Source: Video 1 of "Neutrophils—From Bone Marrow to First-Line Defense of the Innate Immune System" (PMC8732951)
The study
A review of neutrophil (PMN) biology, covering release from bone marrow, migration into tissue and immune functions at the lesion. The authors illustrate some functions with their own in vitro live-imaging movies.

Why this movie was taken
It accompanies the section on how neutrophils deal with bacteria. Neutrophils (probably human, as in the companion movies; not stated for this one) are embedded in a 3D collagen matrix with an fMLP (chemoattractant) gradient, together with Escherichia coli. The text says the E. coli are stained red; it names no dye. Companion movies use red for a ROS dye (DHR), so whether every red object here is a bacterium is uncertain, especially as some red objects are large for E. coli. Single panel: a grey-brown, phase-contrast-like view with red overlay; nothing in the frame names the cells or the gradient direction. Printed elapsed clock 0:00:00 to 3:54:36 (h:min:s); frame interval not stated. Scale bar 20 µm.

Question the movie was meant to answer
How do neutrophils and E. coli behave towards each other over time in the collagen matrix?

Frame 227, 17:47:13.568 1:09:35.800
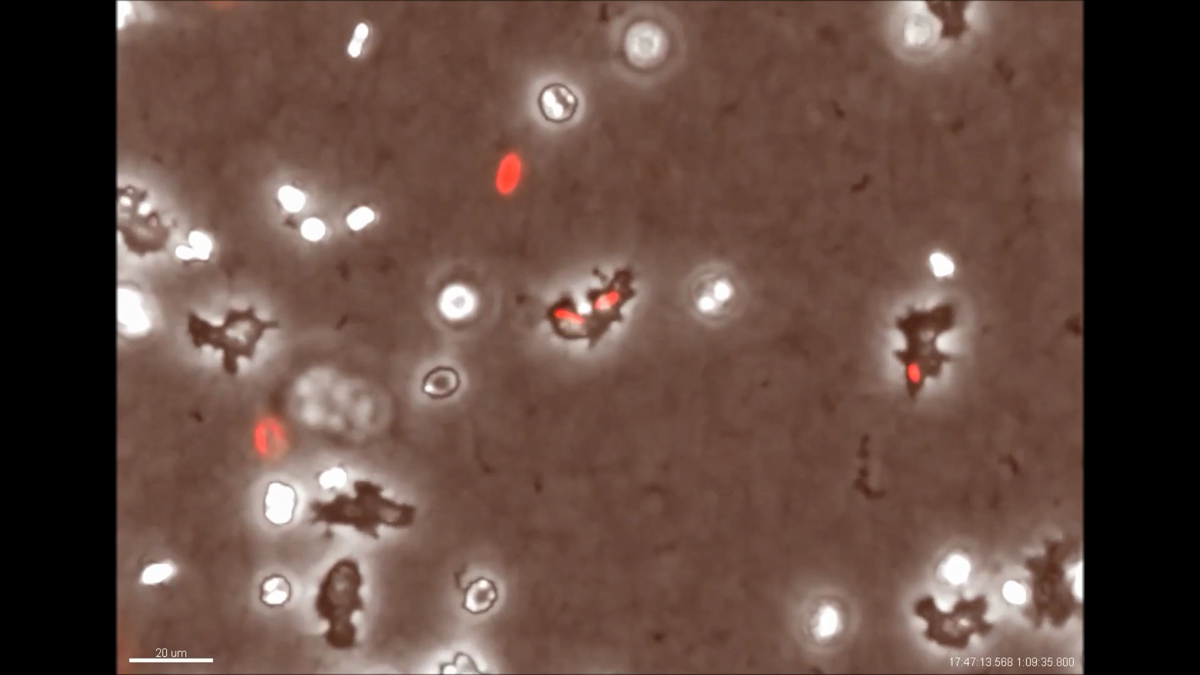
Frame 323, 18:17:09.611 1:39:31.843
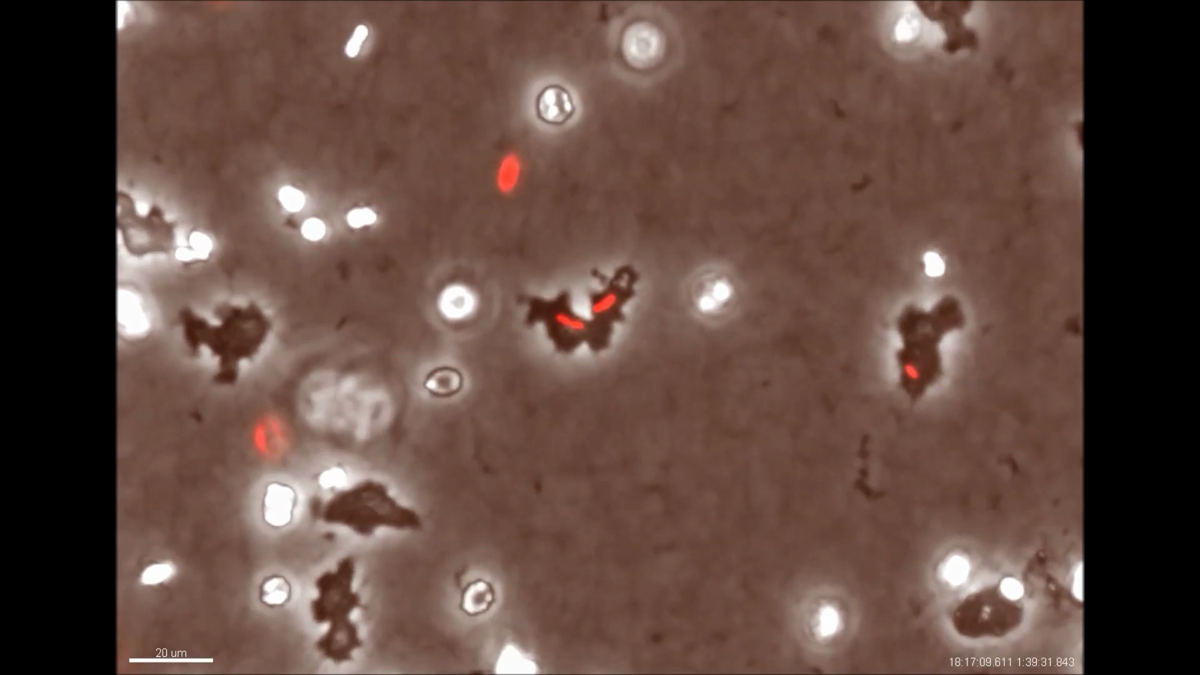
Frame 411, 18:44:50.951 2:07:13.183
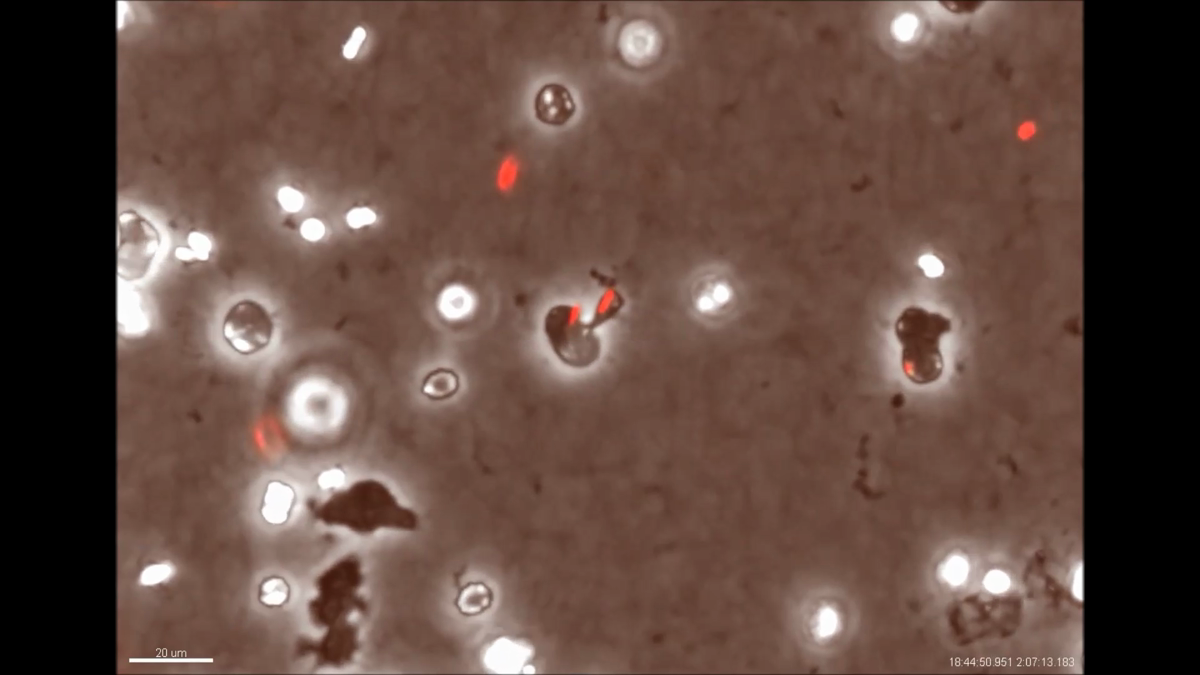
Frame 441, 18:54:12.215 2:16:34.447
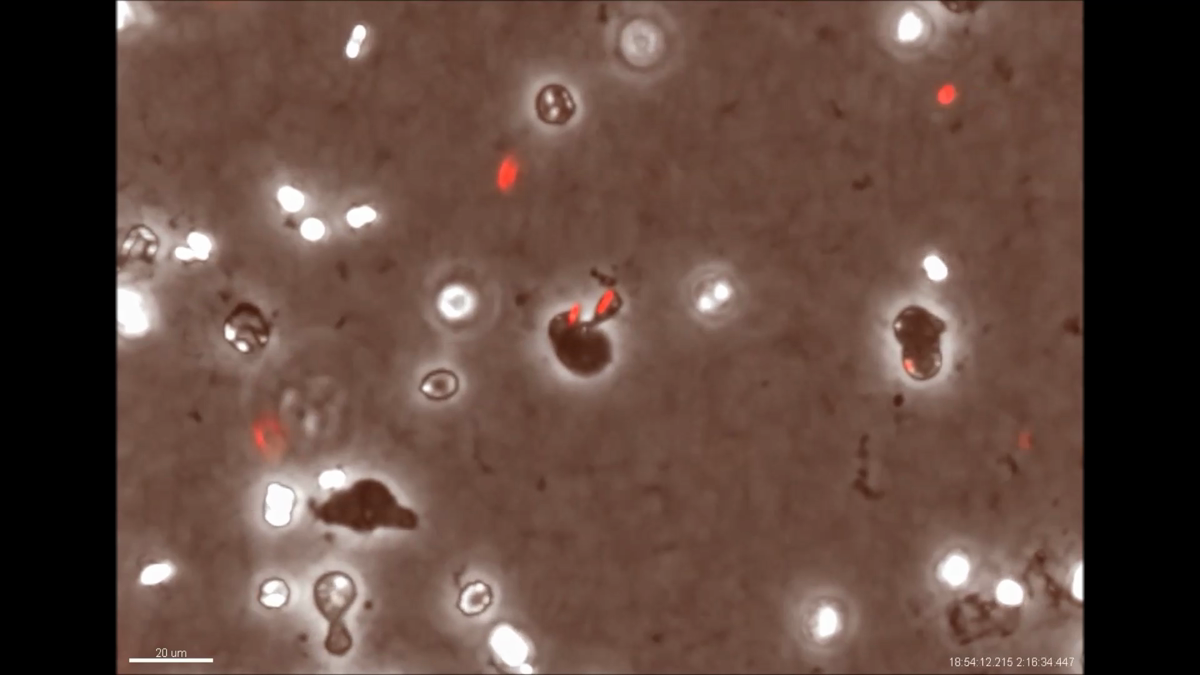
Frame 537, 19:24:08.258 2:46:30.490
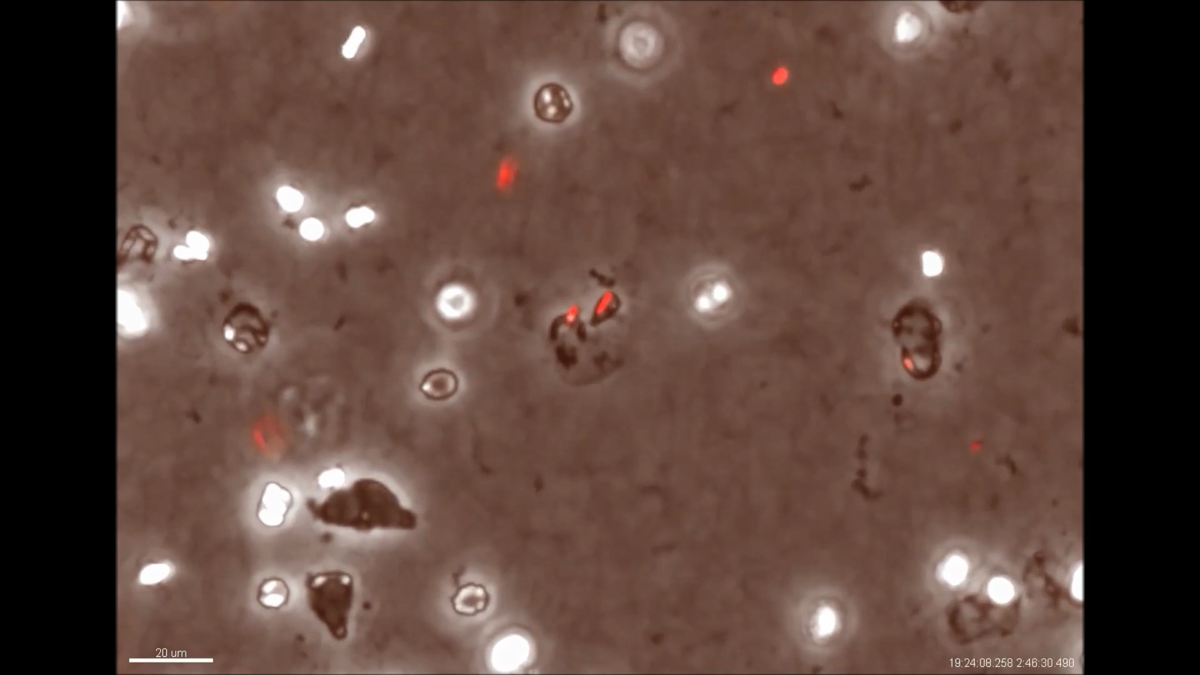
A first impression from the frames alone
Spread neutrophils share a staged death: smoothing and rounding, then collapse within about one sampling step. Spiky, attached cells smooth, round or swell for minutes to tens of minutes, then lose their dark body or refractile form abruptly, often within about 40 s. Cells with and without visible cargo do this, so carrying a stained target is not required. A slow preparatory stage and a sudden end suggest gradual failure of cortex and volume control followed by membrane rupture. NETosis, pyroptosis-like lysis, light damage and necrosis all predict something similar, so the frames cannot choose between them.

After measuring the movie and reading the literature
Neutrophils round up slowly, then burst suddenly
All eight spread neutrophils measured in this gel changed shape slowly and then lost their outline within about a minute, a sequence that Figure 7 of the same paper already describes as NETosis.

Three tests that would settle mechanism cannot be run: a leakage or DNA dye in Video 1, an unilluminated control, and inhibitors. What follows is therefore seen shape change plus inference from companion movies.

The observation is real. All eight measured flattened neutrophils end with a sudden, lasting loss of halo: six in one sampled step (~37 s), two in one to two steps. The times run from about 84 to 200 min. The same detector gives relative drops of 0.40-0.84 in these eight cells and no more than 0.26 in 13 of 14 other refractile objects in the field; the exception is an unspread round cell that drops but keeps its outline. This argues against focus, exposure or splicing.

Before the collapse, seven of eight cells smooth and round for about 12-37 min, dated by eye. The lower-left upper cell does not: it smooths over more than an hour and grows a bulge. Some cells become refractile and others stay mainly dark, so the 'shared' pattern is a common order, not one appearance. Cells with and without visible red cargo take part.

The companion movies say what the step probably is. In Video 7 a round cell loses its halo in 27 s, with faint DAPI in the same step and a strong cloud within the next minute. In Video 6, whose set-up the paper equates with Video 1, DAPI follows halo loss by about 1-2 min. In Video 4, described without bacteria, 10 of 11 cells change abruptly and 9 of 11 do so before DAPI crosses threshold. Two results go the other way: cell g turns faintly blue with no sharp step, and cell j collapses while irregular and never crosses threshold. Three more stain late and weakly. Membrane rupture is thus the best reading of the step, and NETosis the likeliest programme, but gasdermin- or NINJ1-type lysis or necrosis remain possible for some cells. Cortex and volume failure were not measured.

The paper already reports the sequence. Figure 7B lists stop of migration, about 30 min of bulging until spherical, membrane rupture in under 15 s and DAPI-stained DNA release. The text adds NETosis 'one after another' and in a cell that had phagocytosed E. coli. Outside the paper, chromatin swelling with rounding and rupture is described in PMC6138659, and swelling nuclei and bursting membranes in an fMLP gradient in collagen in PMC7448108.

What is left is small: the same deaths occur, unremarked, in a movie presented as phagocytosis.

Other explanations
Pyroptosis-like or other gasdermin/NINJ1 lysis, or secondary necrosis: same optics and DAPI-permissive; no inhibitor or caspase data; weak or late staining in 4 of 11 Video 4 cells (h, i, j, k) is compatible with it; ~20%. Light damage as main trigger: no dark control, so untested; 13 of 14 refractile objects in the same illuminated field show no such step, but they may be non-activated cells or other cell types; ~7%, contribution possible. Focus change or detachment: steps are single-cell, lasting, unsynchronised and leave a residue in place; ~2%. Splice, drift or display artefact: near-duplicate frames exist but only repeat frames; registration is stable; ~1%. Bacterial cargo as a requirement: contradicted by cells without visible cargo and by Video 4; out-of-focus or unstained cargo cannot be excluded in Video 1.

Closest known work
Nearest: PMC8732951 (source, opened), Figure 7B: same stages and similar times with DAPI; differs in having no E. coli. PMC6138659 (opened): three phases of NETosis, flattening then rounding with chromatin swelling, cortex disassembly, rupture; t2 82 min to t3 116 min under PMA, ~34 min; differs in stimulus and 2D substrate. PMC7448108 (opened): fMLP gradient in collagen, migration stops, nuclei swell, membranes burst, DAPI enters; no E. coli. PMC8589351 (opened): DAPI-scored NETosis times in several gels; passages read give no shape stages. PMC10418979 (abstract only): flattening, nuclear swelling, ejection. Left as new: only that the same sequence occurs, unremarked, in 8 of 8 measured spread cells of the E. coli movie, by varied optical routes.

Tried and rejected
Dark area as the death measure: it varies together in several cells before frame ~360, probably focus or attachment, so halo loss was used. Solidity was too noisy to date smoothing; onsets were read by eye. Apparent clustering of smoothing onset in four cells (~363-380) was post hoc and not pursued. In the first draft, Video 4 was counted as 10 of 10 abrupt cells with c and l separate; tracks c and l merge, and the re-check gives 10 of 11 distinct cells, with e abrupt and g not. An earlier duration range of 14-37 min is corrected to ~12-37 min for seven cells. Light damage could not be tested. PMC7132277 was not available. Searches on light damage and NINJ1 found nothing closer.

